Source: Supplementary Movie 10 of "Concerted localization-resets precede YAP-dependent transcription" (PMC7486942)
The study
The authors tag YAP and reporters of its target genes at their native loci in cultured human cells, and use live imaging to ask how the movement of YAP between nucleus and cytoplasm relates to transcription of its target genes.

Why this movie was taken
It is part of testing the transcription reporter lines with a known stimulus. The cells are MCF10A, a non-transformed human breast epithelial line, with a 24×MS2 cassette knocked in to a YAP target gene, ANKRD1 or AREG (which one is not clear from the file). They also express MCP-mNeon-NLS, a nuclear-targeted fluorescent protein (shown in gray) that binds MS2 RNA. It fills the nucleus at a level that varies between cells; a sharp bright spot inside a nucleus marks a site of active transcription. YAP itself is not shown. Cells are serum-starved (20 h in the paper's protocol), then given serum. Single panel, live confocal imaging; a red border and the label "Serum added" mark frames after addition. Scale bar 20 µm. No clock is printed and the frame interval is not known.

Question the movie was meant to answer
Does transcription of the tagged gene change when serum is added, and if so, when, in which cells and for how long?

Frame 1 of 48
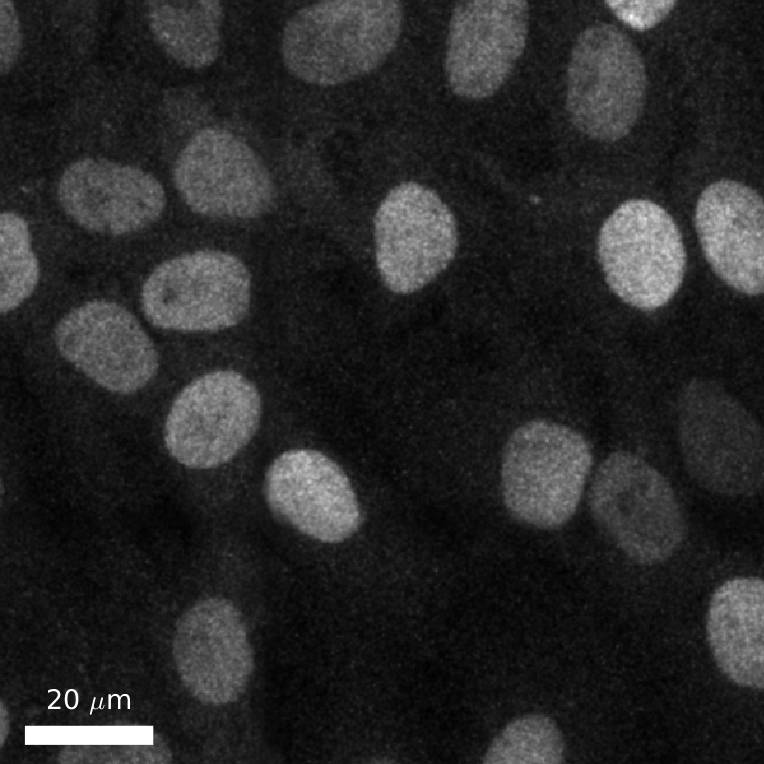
These MCF10A breast epithelial cells have gone without serum, and at this moment the tagged YAP target gene appears silent or nearly so in all of them. Each nucleus holds a diffuse pool of MCP-mNeon-NLS with no convincing sharp spot, so no locus carries enough nascent MS2 RNA to stand out. Weak transcription could hide beneath the pool, especially in the brightest nuclei, or lie outside the focal plane. The several-fold spread in nuclear brightness reflects how much coat protein each cell expresses, not how active the gene is. Darker patches in some nuclei are probably nucleoli, and the one faint speck outside any nucleus cannot be a transcription site.

When polymerases read through the knocked-in cassette, each new transcript folds 24 stem-loops that bind MCP, so an active locus should gather fluorescence into a point and lose it as transcripts are released. From other work, serum lipids such as LPA and S1P act through G-protein-coupled receptors and Rho to restrain LATS kinases, letting YAP enter the nucleus and drive transcription with TEAD. Serum also activates SRF and ERK signalling, so a response here would not by itself prove that YAP caused it. Serum has not yet been added; this is the baseline for judging which cells respond, and when.

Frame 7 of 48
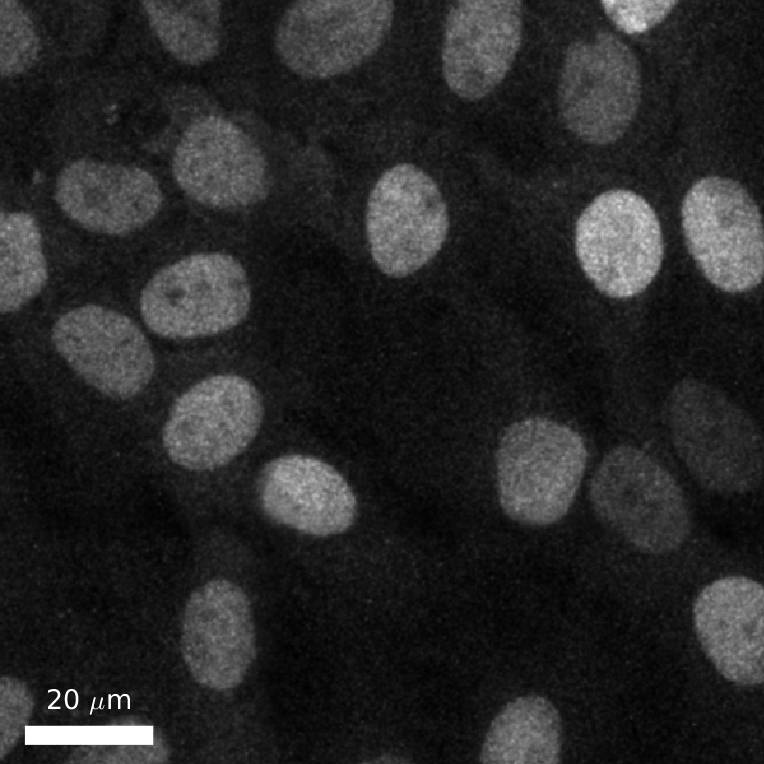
The tagged gene stays essentially off while the cells remain starved: up to this frame no nucleus builds a spot that persists, and serum has still not been added. The upper-middle nucleus briefly shows one small bright point, circled by the authors just inside its outer rim at frame 2, but it is gone one frame later. That could be a very short basal burst, a locus slipping through the focal plane, or noise; it is no stronger than chance grain in other nuclei, so a single appearance cannot decide. Starvation leaves transcription rare or too weak to detect here, though not provably zero.

The cells themselves are alive and mobile. Their nuclei shift by up to a few micrometres and in different directions, which points to slow crawling or nuclear repositioning rather than stage drift. The nuclear MCP pool stays broadly steady in each cell, so a spot that later persists should be readable against this quiet baseline.

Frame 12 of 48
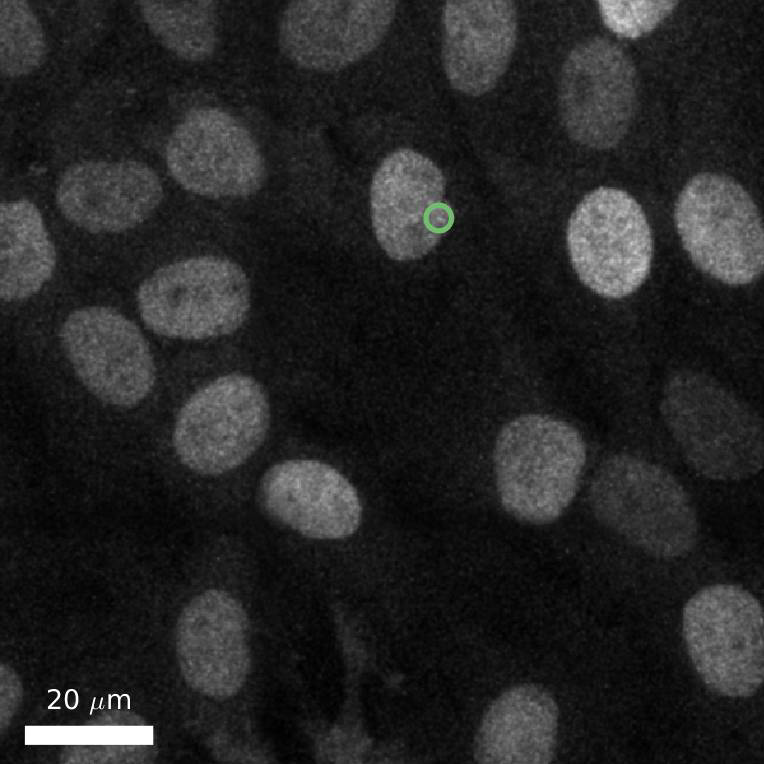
The tagged gene remains silent in nearly every starved cell, but the upper-middle nucleus now shows a second candidate for basal transcription. A faint MCP-mNeon point, circled by the authors, sits at the same side of the nucleus as the brief flash at frame 2, about 3 µm further along the rim. If it is real, several polymerases are probably on the cassette at once, giving a weak burst without serum, which has still not been added. The point alone is no stronger than ordinary grain in the nuclear pool and is absent in the frames just before. Its return to the same side of the same cell makes an occasionally firing locus somewhat more likely, without proving it. A rim position is plausible for a gene locus but also hard to tell from an irregular nuclear edge.

Elsewhere, nuclei keep drifting slowly without gaining spots. Near the bottom, a faint irregular extension appears outside any nucleus, probably cytoplasm of a cell spreading or moving into focus; it says nothing about transcription.

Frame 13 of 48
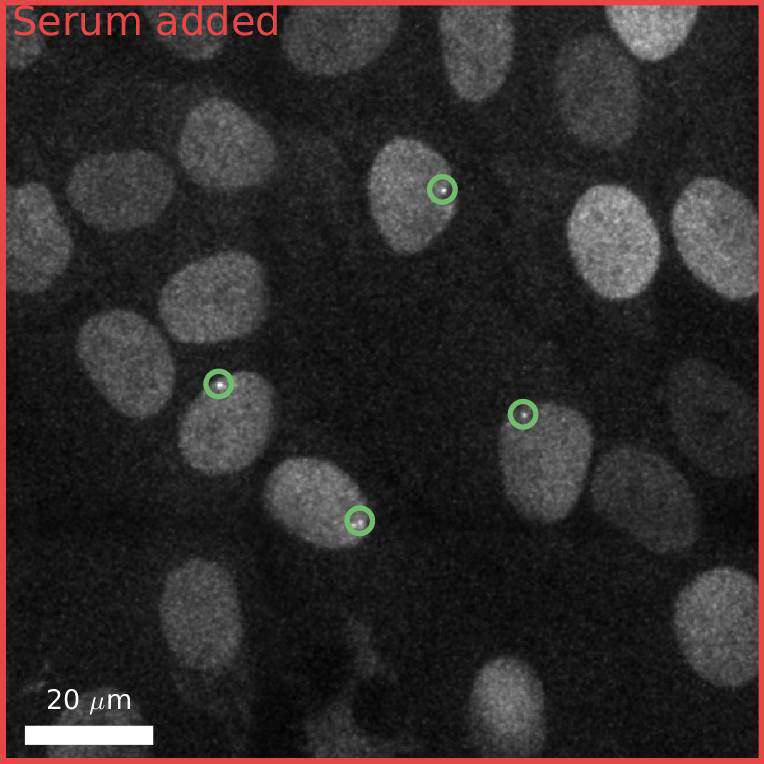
Serum has been added, and the tagged gene is on in several cells at once: four of twenty-odd nuclei now hold a sharp MCP-mNeon point just inside the rim, where only one faint candidate existed a frame ago. The upper-middle, left-of-centre, right-of-centre and elongated below-centre nuclei carry them, each clearly above any grain seen before serum. At each point several polymerases are probably on the cassette together, gathering coat protein onto nascent RNA. The upper-middle point is on the side marked before serum, consistent with a basally firing locus that serum strengthened.

The speed of this start cannot be judged. Nuclei have moved about 1.3 µm since the last frame against about 0.4 µm in an ordinary step, as far as they previously went in some eight frames, so a pause or disturbance during serum addition probably separates the two images. Several nuclei also look 10–18% larger and some dark nucleolar patches fade, pointing to a shifted focal plane or rapid nuclear spreading. A new plane may have exposed some loci, although four at once after a quiet baseline favours a real response. All four lie near the nuclear edge, hinting at a peripheral home for this gene.

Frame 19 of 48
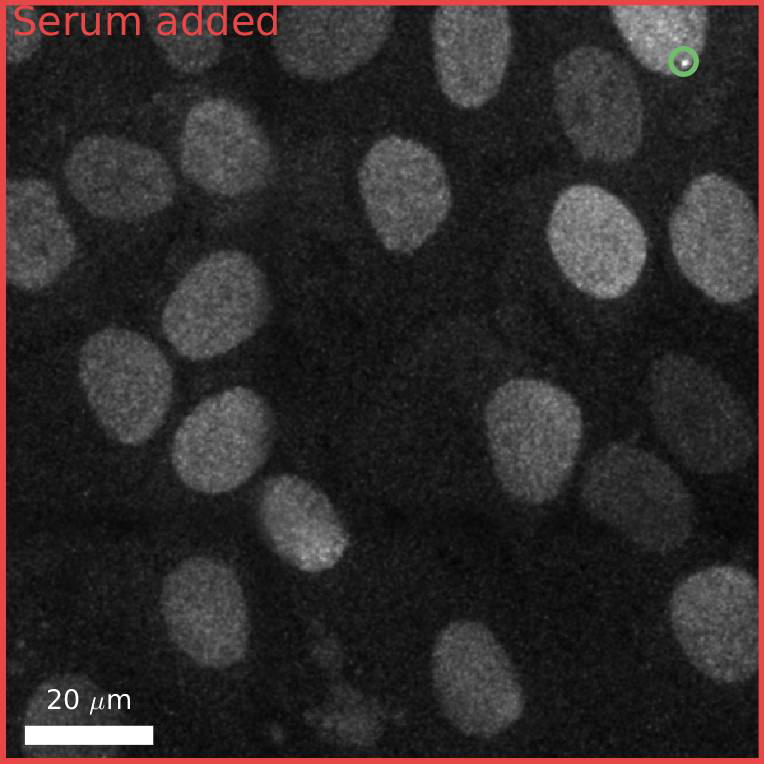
After serum the cells keep the tagged gene on for different lengths of time, and they are not synchronised. The left-of-centre and right-of-centre nuclei lose their sharp points after the first serum frame, the former leaving a weaker grain near the same place for one more. The upper-middle cell keeps its spot for two more frames before going dark. As polymerases finish and release their transcripts, bound MCP-mNeon should return to the pool, which remains steady enough that bleaching is an unlikely cause.

The elongated nucleus below centre stays active longer. A point persists near one end for six consecutive frames, 13–18, mostly without a circle, and sweeps round as the nucleus rotates. A point that turns with its nucleus is expected of a chromosomal locus and not of noise. Its brightness varies and it breaks into faint grains now, so polymerase loading may be tailing off.

A new cell at the upper right lights up two frames after serum, weakens, drops out once and returns near the same end, suggesting one locus re-firing or slipping in and out of focus.

Most nuclei show no spot. Cells may differ in signalling or chance of promoter firing, and a locus outside the focal plane would also be missed.

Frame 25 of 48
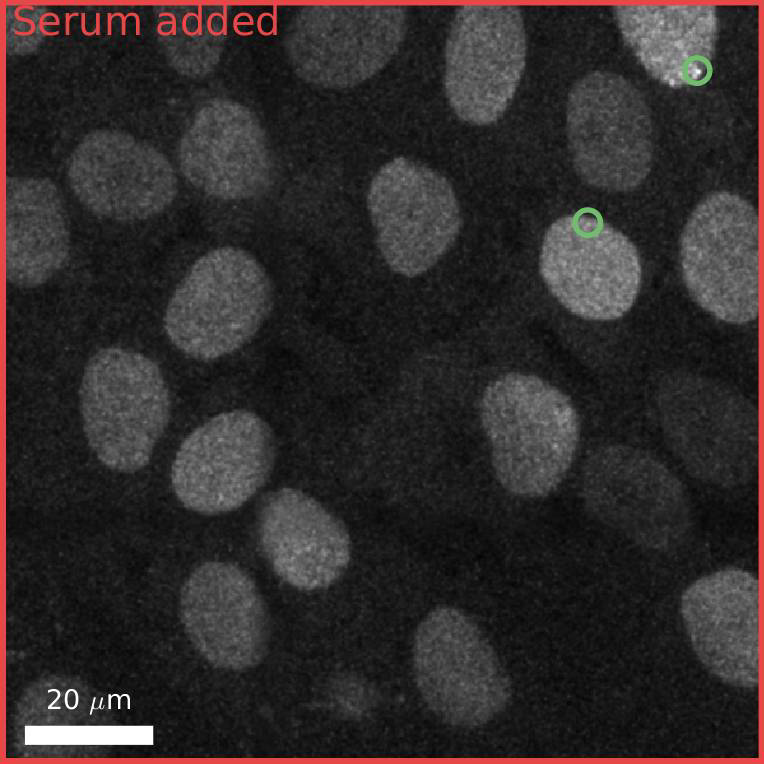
One cell now carries most of the visible serum response: the upper-right cell keeps its locus active while transcription elsewhere has almost died away. After one missing frame its MCP-mNeon spot returns near the same end of the nucleus and persists for five frames, even as the nucleus moves. Polymerases are probably loading repeatedly, renewing nascent RNA as finished transcripts leave. The abrupt gap and return could be a pause between bursts, but a locus briefly leaving focus is at least as likely. A second, unmarked bright point stands about 4 µm away in the same nucleus at this frame; it could be another allele or a sister copy, but how many copies carry the tag is not known.

The elongated nucleus below centre has a marked point one frame after the last note and a fainter unmarked one three frames later, both near the end that was active earlier. Its gene therefore seems to be tailing off with intermittent weak firing. The brightest nucleus, below the upper-right cell, has a circled rim point only now, no stronger than the grain of its pool, so a late burst is unproven. Most neighbours stay dark despite presumably sharing the serum, consistent with cell-specific signalling or infrequent promoter firing.

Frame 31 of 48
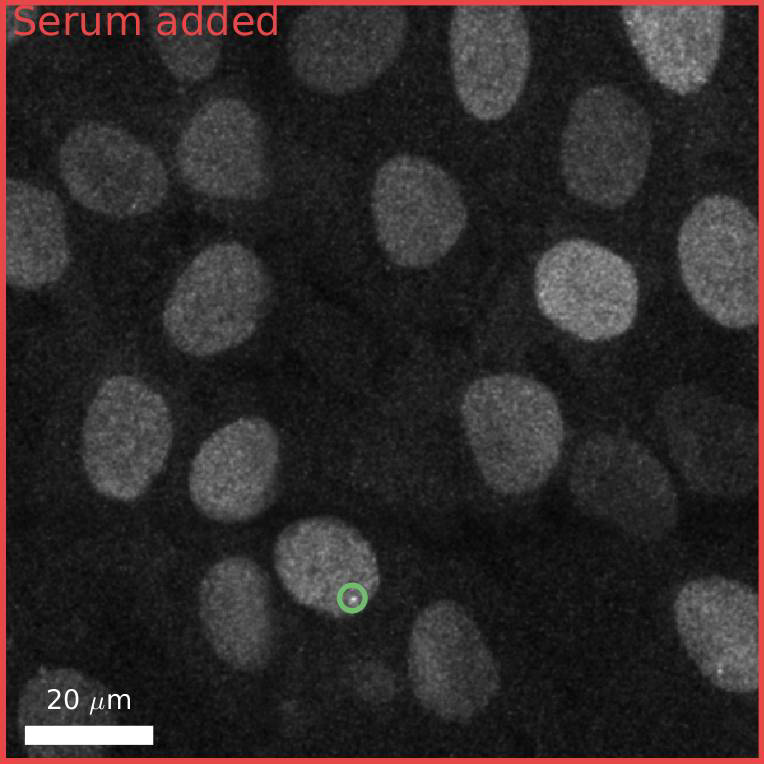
The long-lived response in the upper-right cell ends while the elongated nucleus below centre, one of the first four to respond, fires again. The upper-right cell has a marked MCP-mNeon spot for four more frames, nine in a row. At frame 27 the mark sits about 3 µm away, near the second point seen in the last note, before returning, so two sites may be contributing. At frame 30 the spot is gone while the nuclear pool stays bright: reloading of polymerases has probably stopped and the last transcripts have left, although the locus could have moved out of focus.

In that same frame the elongated nucleus, now rounder, lights a sharp point near its edge, dimmer in the next frame. A fainter, unmarked point appeared at the same end four frames earlier, and this is about where its locus was last seen, so one locus is probably re-firing after a pause. The nucleus also broadens and shifts, so improved focus may contribute. Firing again this long after serum fits a promoter that switches between active and silent states.

The brightest nucleus remains doubtful. Its marked point jumped to another side within one frame and was no stronger than grain, then an unmarked point stood out on its right rim for a single frame, 30, which could be a very short burst.

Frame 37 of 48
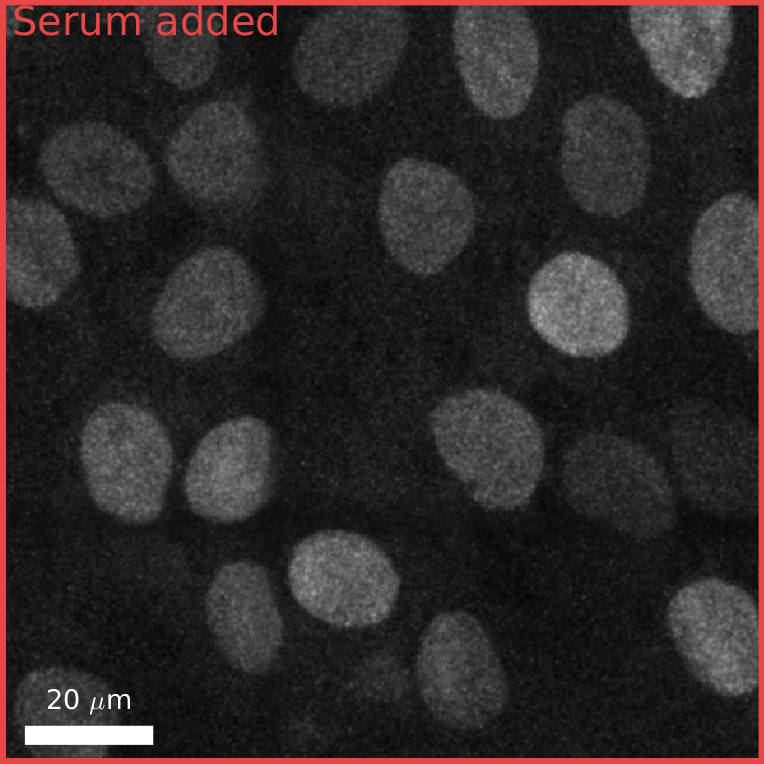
The upper-right cell, apparently the one behind the nine-frame response, switches its locus on again, so transcription there had paused rather than ended. Two very faint marks appear in its nucleus for one frame, no stronger than grain and most likely noise. After a blank frame, one MCP-mNeon point sits near its lower edge for three frames, sharp in the first and last and weak between, then disappears. Polymerases probably loaded as a fresh convoy, though the locus may also be moving through focus.

The elongated nucleus keeps its fading point for two more frames and loses it, consistent with transcripts being released after loading stops. This second episode lasted four frames, at the end of the nucleus that was active soon after serum. A weak mark two frames later lies elsewhere on its rim and is no stronger than grain, so it is probably noise.

No nucleus now shows a convincing spot, and most stayed dark throughout. Two cells, the upper-right and the elongated one, have now each fired again after a silent gap. Repeated firing in the same cells favours a lasting difference in signalling or promoter state, but two cells cannot establish it.

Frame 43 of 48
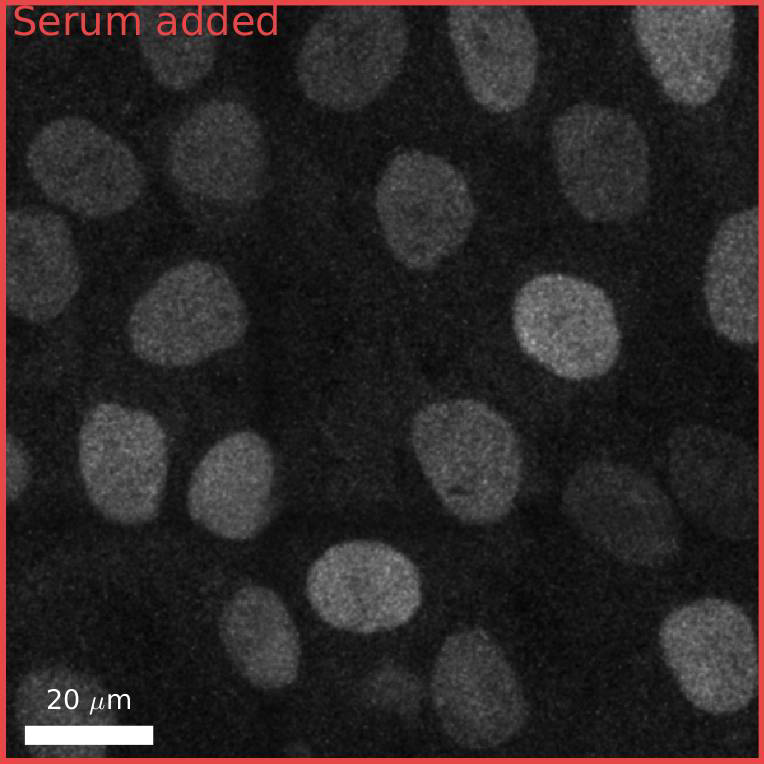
The tagged gene now fires briefly in the brightest nucleus, right of centre, while most other cells stay silent. An MCP-mNeon point appears at its right rim at frame 38, sharpens in the next frame in nearly the same place, then vanishes as the surrounding pool stays bright. Polymerases probably loaded as a short convoy and released their transcripts, though the locus could have left focus. The site is close to where this nucleus showed a one-frame point at frame 30, so one locus may be firing occasionally; its other, weaker marks remain doubtful. A single mark at the cropped edge of the upper-right nucleus lasts one frame and cannot establish another re-firing there. Serum therefore has not led to sustained population-wide activity; late bursts could be residual response or basal firing.

Separately, the nucleus below the bright one turns a notch in its lower-left rim into an enclosed dark slit, probably an envelope fold holding cytoplasm that lacks the nuclear-targeted protein. No transcription spot accompanies it.

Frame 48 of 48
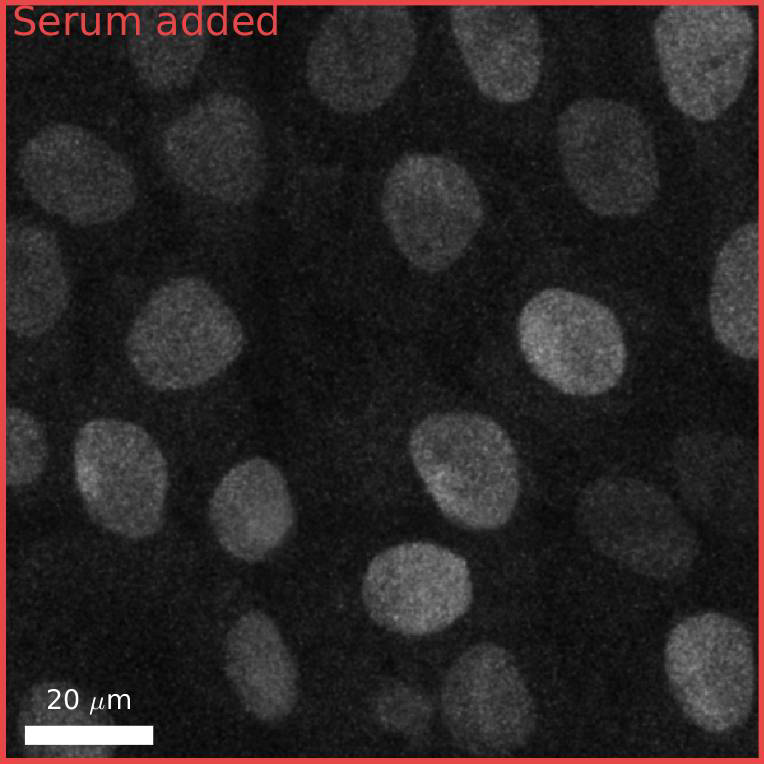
The tagged gene returns to near silence by the movie's end, with no convincing new burst. In the brightest nucleus a faint MCP-mNeon point is circled for two frames at the lower-left rim, then fades into the pool. It is no stronger than the surrounding grain and lies on the opposite side from this nucleus's earlier burst, so noise, or less likely a second allele, explains it better than the same locus firing again.

Two other nuclei end with broad brighter patches along one side. These are too diffuse to call transcription sites; uneven nuclear shape or coat-protein distribution is likelier. The dark slit disappears from the nucleus below the brightest one, suggesting the probable fold opened, flattened or left focus.

Overall, more firing is seen from the first frame after serum, but only in a minority of cells. Most bursts are brief, while the upper-right and the elongated cell stay active longer and both fire again after pauses. That pattern fits a transient rise in burst probability, with sporadic late firing. By now the diffuse MCP pool has lost roughly a third to half of its brightness in many nuclei since serum, so weak late bursts may be harder to see. Without YAP visible or a serum-free control, this movie cannot assign the response to YAP or separate late bursts from basal activity.

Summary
MCF10A cells carry an MS2-tagged YAP target gene whose nascent RNA gathers MCP-mNeon into a point when several polymerases are on it together. Through frames 1–12, starved cells were nearly silent; the only two marked points, at frames 2 and 12, were faint and on the same side of the upper-middle nucleus. Serum is marked from frame 13, when four of twenty-odd nuclei showed spots. Two faded at once, one leaving a weak trace at frame 14, and the upper-middle one lasted to frame 15. The elongated nucleus below centre kept a point at one end through frames 13–18, flickered, then fired again at frames 30–33. A cell at the upper right lit up at frame 15, flickered, was marked at frames 21–29, and fired again at frames 34–36. The brightest nucleus gave a short burst at frames 38–39. By frame 48 the gene was again nearly silent. From other work, serum lipids such as LPA and S1P activate YAP through G-protein-coupled receptors (PMC6563442), and ANKRD1 carries both SRF and TEAD sites (PMC5795783). Real times are unknown; a companion serum movie, also with twelve frames before serum, runs at 5 minutes per frame, but this one prints no clock.

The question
The movie answers this partly. Transcription is higher after serum: frame 12 has one faint candidate and frame 13 four clear spots. The true delay is hidden, because nuclei moved about 1.3 µm between these frames against 0.4 µm normally, so a pause or disturbance during addition is likely. The focal plane or nuclear shape also changed, which may have exposed some loci. Convincing spots appear in about six cells. Most bursts last one to four frames; the elongated cell stays active for about six and the upper-right cell for about nine, and both fire again. Activity is sparse by frame 37 and nearly gone at 48. Loss of focus could shorten or hide bursts. With no YAP signal, no serum-free control and few cells, the movie cannot assign the response to YAP or separate late bursts from basal firing.

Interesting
First, the elongated and upper-right cells fire repeatedly while most neighbours stay dark. In the elongated nucleus the point turns with the nucleus and returns at the same end, so a single locus probably switches on and off. This could reflect lasting differences in signalling or promoter state, or chance; my confidence is low with two cells. Imaging YAP and MS2 together through two serum pulses would test whether the same cells respond.

Second, the first spots may not follow nuclear YAP. In the study's YAP movie most nuclei still look dark at the 15-minute serum frame and fill by about 30–45 minutes, whereas here spots are present in the first serum frame. Either the pause was long, or early firing needs little nuclear YAP or uses SRF or ERK. My confidence is low because the interval is unknown. A clocked recording of YAP and MS2 in one cell, with and without an SRF-pathway inhibitor, would separate these.

Third, most convincing spots lie near the nuclear edge. The gene may sit peripherally, but points are also easier to see where the MCP pool is thin. My confidence is low to moderate. DNA FISH with a lamin stain, in active and silent cells, would separate these.

Fourth, many nuclei travel further after serum: over eleven frame steps the typical shift rises from about 1.5 to 3 µm, and the elongated nucleus goes from under 1 µm (frames 1–12) to about 11 µm (frames 37–48). The upper-middle nucleus instead slows. Serum may raise Rho-driven contractility and crawling. My confidence is moderate for movement and low for cause. Tracking in z-stacks with mock addition and ROCK inhibition would test it.

